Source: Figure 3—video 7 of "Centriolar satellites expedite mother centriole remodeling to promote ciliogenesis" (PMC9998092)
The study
Centriolar satellites are small membrane-less granules around the centrosome and ciliary base; the protein PCM1 is a main component. The authors made mice lacking PCM1 and examined centrioles and cilia in several tissues and cultured cell types, including cells that carry many motile cilia.

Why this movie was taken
It is the mutant half of a pair, the other being wild-type cells (video 6). Mouse tracheal epithelial cells from Pcm1−/− mice were grown in culture and kept at an air–liquid interface for 12 days to become multiciliated. For live imaging the culture membrane was cut out and laid cilia side down in medium on a glass dish. High-speed video microscopy, 60x water-immersion objective, 250 frames per second; single greyscale panel, no fluorescent marker mentioned. The printed clock runs from 0 to 996 ms, so the movie covers about one second of real time. Scale bar 5 µm. No individual structure is labelled in the frames.

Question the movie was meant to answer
What is the motion of the cilia like, including its frequency, in tracheal cells without PCM1, for comparison with wild-type cells?

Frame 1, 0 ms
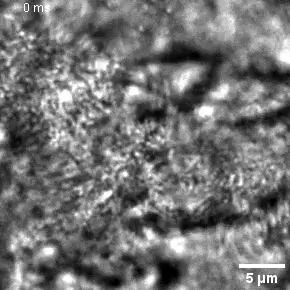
These tracheal epithelial cells have had 12 days at the air-liquid interface to become multiciliated, and the frame views their ciliated surface. A mature multiciliated cell carries a hundred or more motile cilia, each several micrometres long and rooted in a basal body. In each cilium, dynein arms slide the microtubule doublets of the axoneme against one another, bending it in a power stroke and a recovery stroke. In airways, coordinated beating, typically around 10–20 Hz near body temperature, propels mucus.

These cells lack PCM1, the scaffold of centriolar satellites, which in other cells help traffic proteins to centrioles and cilia. The experiment asks whether cilia formed without it can beat, and how fast and in what pattern. At 4 ms per frame, a 10 Hz beat would be sampled about 25 times per cycle.

The mutant epithelium appears to bear cilia: dense, fine speckle and short streaks cover broad patches, probably cilia seen nearly end-on or tilted in unlabelled, refractive contrast. Microvilli could contribute to this texture. Smoother areas beside them may be non-ciliated cells or surface out of focus, and the dark clefts may be cell borders or folds. One still frame cannot show whether the cilia are moving, so beating and frequency remain open.

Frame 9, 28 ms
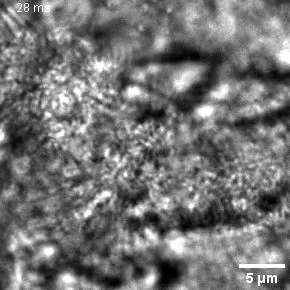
Cilia on these PCM1-lacking cells are moving, most likely by active beating. Within 28 ms the fine speckle over the ciliated patches rearranges step by step, and a compact bright cluster in the largest patch breaks into smaller spots. Parallel streaks, probably tilted shafts, appear at the corner of the culture nearest the clock and along the lower dark cleft. Neighbouring smooth bodies and the clefts hold their positions, so drift of the whole membrane cannot explain the change. Passive jostling should be much smaller for anchored cilia over this time, although beating neighbours could drag some along.

The motion also makes cilia a better explanation for the speckle than microvilli, which do not beat. At least some axonemes therefore probably have working dynein motors without PCM1. At 10–20 Hz, 28 ms would be only about a quarter to half of a cycle, and no pattern has clearly returned, so frequency, stroke direction and coordination remain open.

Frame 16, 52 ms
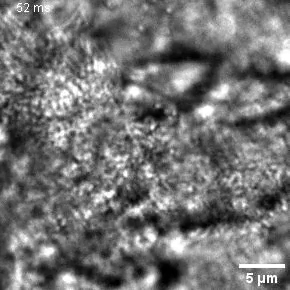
Cilia on the PCM1-lacking cells keep changing posture, and neighbouring patches do not change together. Near the lower cleft, a continuous bright bar, perhaps several aligned shafts, has broken into spots by 40 ms, partly re-forms, and is beaded again at 52 ms. In the corner by the clock, parallel streaks last until about 44 ms, then give way to fine speckle with a few faint lines. A curled bright cluster also appears just below the lower cleft by 48 ms and remains.

A shaft lying in the focal plane shows as a streak and one pointing through it as a spot, so these exchanges probably mark axonemes bending through different parts of their stroke. The smooth bodies stay fixed, which still argues against whole-culture drift. The staggered timing suggests phase differences between ciliary groups, though metachronal waves also stagger beating in healthy airway cells, so it is not evidence of a defect. No patch clearly completes a cycle, leaving frequency unresolved.

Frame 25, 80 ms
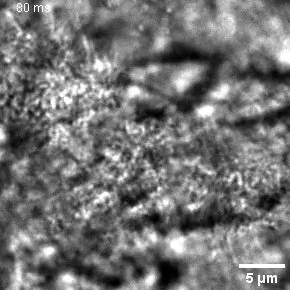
Cilia on the PCM1-lacking cells keep beating, and several now swing into view along their length. Along the upper edge of the largest patch, a fan of parallel streaks is clear at 68–72 ms and reduced to one or two short shafts by 80 ms, when a separate oblique streak stands out in the corner by the clock. Near the right end of the lower cleft, speckle gives way to short lines and then hooked shapes, consistent with curved axonemes, although overlapping cilia could also produce them.

Below that cleft, faint curved lines again cross the smoother surface, as they did in the first few milliseconds, so this is a posture that comes back. They are probably cilia from the bordering cell reaching over it during their stroke. The curled cluster there did not persist: it fades after 60 ms and has dispersed by 72 ms, so it was probably a passing arrangement of shafts.

The bar above the cleft looks more continuous again, but one partial return among overlapping cilia cannot give a reliable period. Frequency and stroke direction remain unresolved.

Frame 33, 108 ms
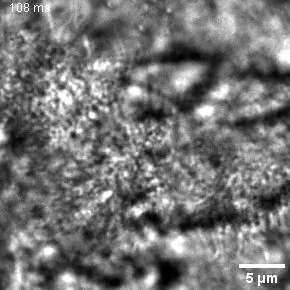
Cilia in the largest patch on these PCM1-lacking cells are now closing their first beat cycle. After looking unlike the opening frame since about 20 ms, the patch's speckle comes back toward its starting arrangement at 108 ms, and so does the bar above the lower cleft. Anchored cilia that retrace the same path would do this once per beat, so these groups probably beat at about 9 Hz, although one return is thin evidence for a steady rate.

A group at the right end of the lower cleft shows local alignment. By 104–108 ms, short parallel shafts stand there like a comb across the cleft's lower margin, where only faint curved lines were visible at 80 ms. This supports the idea that cilia at the cell border reach over the smoother surface, and neighbours probably share a similar bending plane.

In the largest patch, one bright bar seen at 92 ms becomes compact and round by 104 ms, as expected if a tilted shaft turns toward the line of sight, though overlapping cilia could mimic this. One short shaft at that patch's upper edge barely moves, so it may be paused or moving mainly in depth. Single cilia still cannot be followed through a full stroke, so stroke direction remains open.

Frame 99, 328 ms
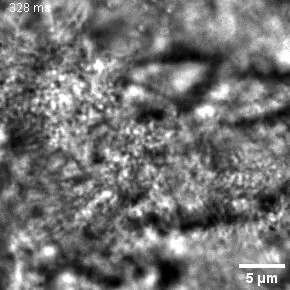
Cilia on the PCM1-lacking cells keep beating from fixed places, and neighbouring groups keep different rhythms. In the largest patch, and in the bar above the lower cleft, each arrangement of shafts returns about 110 ms later, a beat near 9 Hz. At the right end of the lower cleft the return takes about 150–160 ms: the comb of parallel shafts first seen at 108 ms strengthens until about 136 ms, gives way to scattered oblique shafts, is prominent again around 288–300 ms and has mostly collapsed into speckle by 328 ms. That group therefore beats nearer 6–6.5 Hz. Two rates within about 20 µm suggest that different cells set their own pace.

Just above that cleft, curved parallel shafts emerge around 260–288 ms and then lose alignment, so neighbours probably bend together for part of the stroke. Faint shafts also cross the smooth body beside the upper cleft around 120–145 and 240–276 ms, so cilia there probably sweep over a neighbour too. The shaft I suggested might be paused changes shape and fades, so it is probably moving. Smooth bodies and clefts remain fixed, and ciliary coverage looks unchanged.

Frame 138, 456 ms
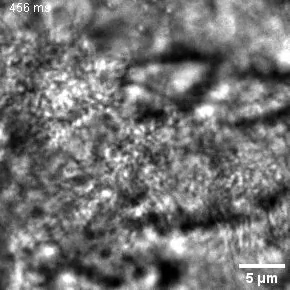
The cilia on the PCM1-lacking cells are still beating, and groups of neighbours repeatedly line up during the stroke. At the right end of the lower cleft, the comb seen around 288–300 ms is mostly absent through 372 ms. Short lines cross the cleft by 412 ms, and by 456 ms long parallel shafts reach over the smoother surface below. This third strong comb suggests that adjacent axonemes share a bending plane and some timing.

It comes about 160 ms after the last one, again a beat near 6–6.5 Hz, while the largest patch still returns every 110 ms or so. The slower group is therefore regular rather than missing beats. Temperature strongly affects beat rate, but it should be the same for cells this close, so the difference probably lies in the cells or their local load. It is not by itself evidence of a defect.

Faint shafts cross the smooth body beside the upper cleft again around 372–412 ms and then disappear, about 130 ms after the previous crossing, which points to an intermediate rate near 8 Hz there. Ciliary coverage and the fixed smooth bodies are unchanged, consistent with sustained beating by anchored cilia.

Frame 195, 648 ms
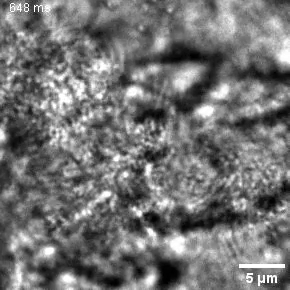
The cilia on these PCM1-lacking cells are still beating vigorously, with no visible loss of ciliary coverage or motion. At the right end of the lower cleft, short shafts appear by 580 ms, extend into long oblique ones over the smoother surface at 592 ms, are strong until about 612 ms, and have largely faded by 632 ms. Neighbouring axonemes therefore still bend together in roughly the same plane.

This strong comb comes about 155 ms after the one at 456 ms, so the group keeps its beat of about 6–6.5 Hz. Fainter lines over the same surface at 540 and 648 ms fall between strong combs. They could be the same cilia in the opposite stroke, because similar postures can occur in both the power and recovery strokes.

The largest patch keeps its faster rhythm, near 9 Hz: curved shafts at its upper edge show at 552 and 648 ms, roughly one of its cycles apart. Faint shafts cross the smooth body around 516–528 ms and more clearly at 640–656 ms, about 125 ms apart, supporting an intermediate rate near 8 Hz for cilia sweeping over a neighbour.

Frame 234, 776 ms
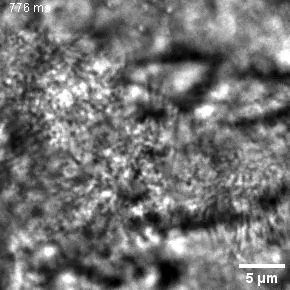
The cilia on these PCM1-lacking cells keep beating from the same anchored sites, and the tissue is otherwise unchanged: smooth bodies and clefts are fixed and ciliary coverage looks the same.

At the right end of the lower cleft, a bright hooked line lies over the smoother surface at 692 ms and is gone by 712 ms, probably one strongly bent axoneme or two crossing. Short shafts then emerge by 732 ms and form a regular comb at 752–776 ms, so neighbouring cilia again share a bending plane and some timing. This is about 160 ms after the previous strong comb, the same slow rhythm as before.

Curved shafts at the upper edge of the largest patch return near 752 ms, about 104 ms after 648 ms. The bar above the lower cleft, broken up around 692–712 ms, re-forms by 732–752 ms. These groups still fit about 9 Hz, so the two rates belong to different places and neither is an error in counting the other. Parallel shafts cross the smooth body again at 764–776 ms, about 120 ms after the last crossing, keeping its intermediate rate.

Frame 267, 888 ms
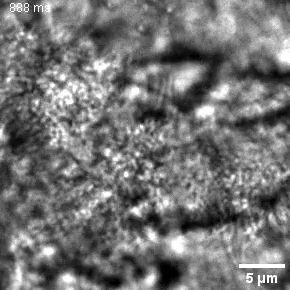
The cilia on these PCM1-lacking cells keep beating from fixed sites, with ciliary coverage, smooth bodies and clefts unchanged, so nothing suggests the motors are failing late in the recording.

At the right end of the lower cleft, the comb lengthens into oblique shafts at 792 ms and fades by 812 ms. Fainter, sparser lines lie over the smoother surface at 832–840 ms, and short shafts begin to gather at the cleft again by 868–888 ms. The first could be the opposite stroke of the same beat, and the second the start of the next comb, which fits the group's cycle of about 160 ms.

Shafts fan out along the upper edge of the largest patch around 840–860 ms, about 100 ms after 752 ms, close to the patch's own cycle of about 110 ms. Parallel shafts also cross the smooth body beside the upper cleft at 888 ms, about 120 ms after the previous crossing, so that group keeps a beat near 8 Hz. Groups with different rates must drift in and out of step with one another, so their changing alignment does not show poor coordination within a cell.

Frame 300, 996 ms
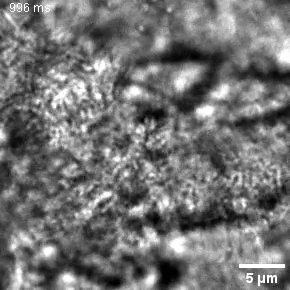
Cilia on these PCM1-lacking cells are still beating at the end of the one-second recording, with coverage, smooth bodies and clefts unchanged. At the right end of the lower cleft, short shafts appear by 908 ms, form a regular comb at 924–940 ms, and become faint lines by 960–996 ms. Curved shafts sweep together just above the cleft at 924–940 ms.

The strong combs near 130, 300, 456, 610, 770 and 930 ms are about 160 ms apart, and the shafts just above the cleft repeat at the same pace, so this group beats steadily at about 6–6.5 Hz. The weaker alignments between combs may be the opposite stroke.

Shafts at the upper edge of the largest patch return at 960–980 ms, about 115 ms after the last fan, close to the 110 ms at which the rest of that patch repeats. The patch therefore beats at about 9 Hz, faster than the comb group.

Axonemes therefore can beat repeatedly and regularly without PCM1. Whether rate or coordination is altered requires the wild-type movie.

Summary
Multiciliated tracheal cells lacking PCM1 carry fields of motile cilia, and axonemal dynein most likely bends them through repeated strokes from fixed basal sites. The speckle, dense at 0 ms, rearranges by 28 ms while smooth bodies and clefts stay still, so drift cannot explain it. Tilted cilia show as streaks and end-on cilia as spots. Neighbours share postures: fans at the upper edge of the largest patch, first around 68–72 ms, and combs reaching over the smoother surface beside the lower cleft near 130, 300, 456, 610, 770 and 930 ms.

The beat is regular, but its rate depends on place. The largest patch repeats every 108–112 ms, about 9 Hz, and the area around the bright bar at up to 9.5 Hz. Cilia beside and over the smooth body by the upper cleft repeat every 124 ms, about 8 Hz, those in the middle of the strip above the lower cleft at about 7–7.4 Hz, and the comb group every 155–160 ms, about 6.4 Hz. Beating continues to 996 ms with no visible loss of cilia or of motion.

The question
Cilia without PCM1 beat vigorously, repeatedly and in locally aligned groups, at about 6.4–9.4 Hz across most of the moving area, with a median of 8.7 Hz. In the wild-type clip (video 6), measured the same way, most of the area beats at about 8.4–12.2 Hz, with a median of 10.8 Hz. The mutant cells shown here are therefore slower by about a fifth, and their slowest group has little counterpart in the wild-type clip. Postures recur about as faithfully from one cycle to the next in both, so beat regularity does not look impaired.

This is one field of each genotype, and the ranges overlap. The temperature of the two recordings is not given, and beat rate is sensitive to it; healthy mouse tracheal cultures elsewhere beat at 15±5 Hz even at room temperature (PMC3602288). The clips fit a modest slowing but cannot prove that losing PCM1 causes it. Stroke direction and waveform are unresolved.

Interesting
1. Beat rate changes in steps rather than smoothly. Along the strip above the lower cleft it drops from about 9 to 7.4 Hz within 1–2 µm, and further on from 6.9 to 6.4 Hz, with nearly constant rates between. Each plateau is several micrometres wide, so it is probably one cell with its own pace. Wild-type cells also differ in rate from place to place, so this is not a mutant trait. Frequency maps with labelled cell borders would test it.

2. In the central patch, narrow dark marks come in pairs, clearest after about 450 ms: roughly 40 ms apart, then 65–70 ms to the next pair. Cilia probably cross that spot twice per cycle, on the power and recovery strokes. The pairs and the dark phases about 4 µm away share one period of about 105 ms and lie in the same fast region, so they may belong to one cell. I am moderately sure of the pairing, less of its meaning. Sparse labelling and tracking of single cilia would test it.

3. Cilia beside the lower cleft align along one axis and reach over the smooth surface once every cycle of about 160 ms, so their basal bodies may share an orientation without PCM1. Confidence is low to moderate. Staining basal feet and basal bodies in both genotypes, plus bead-flow tracking, would test this.

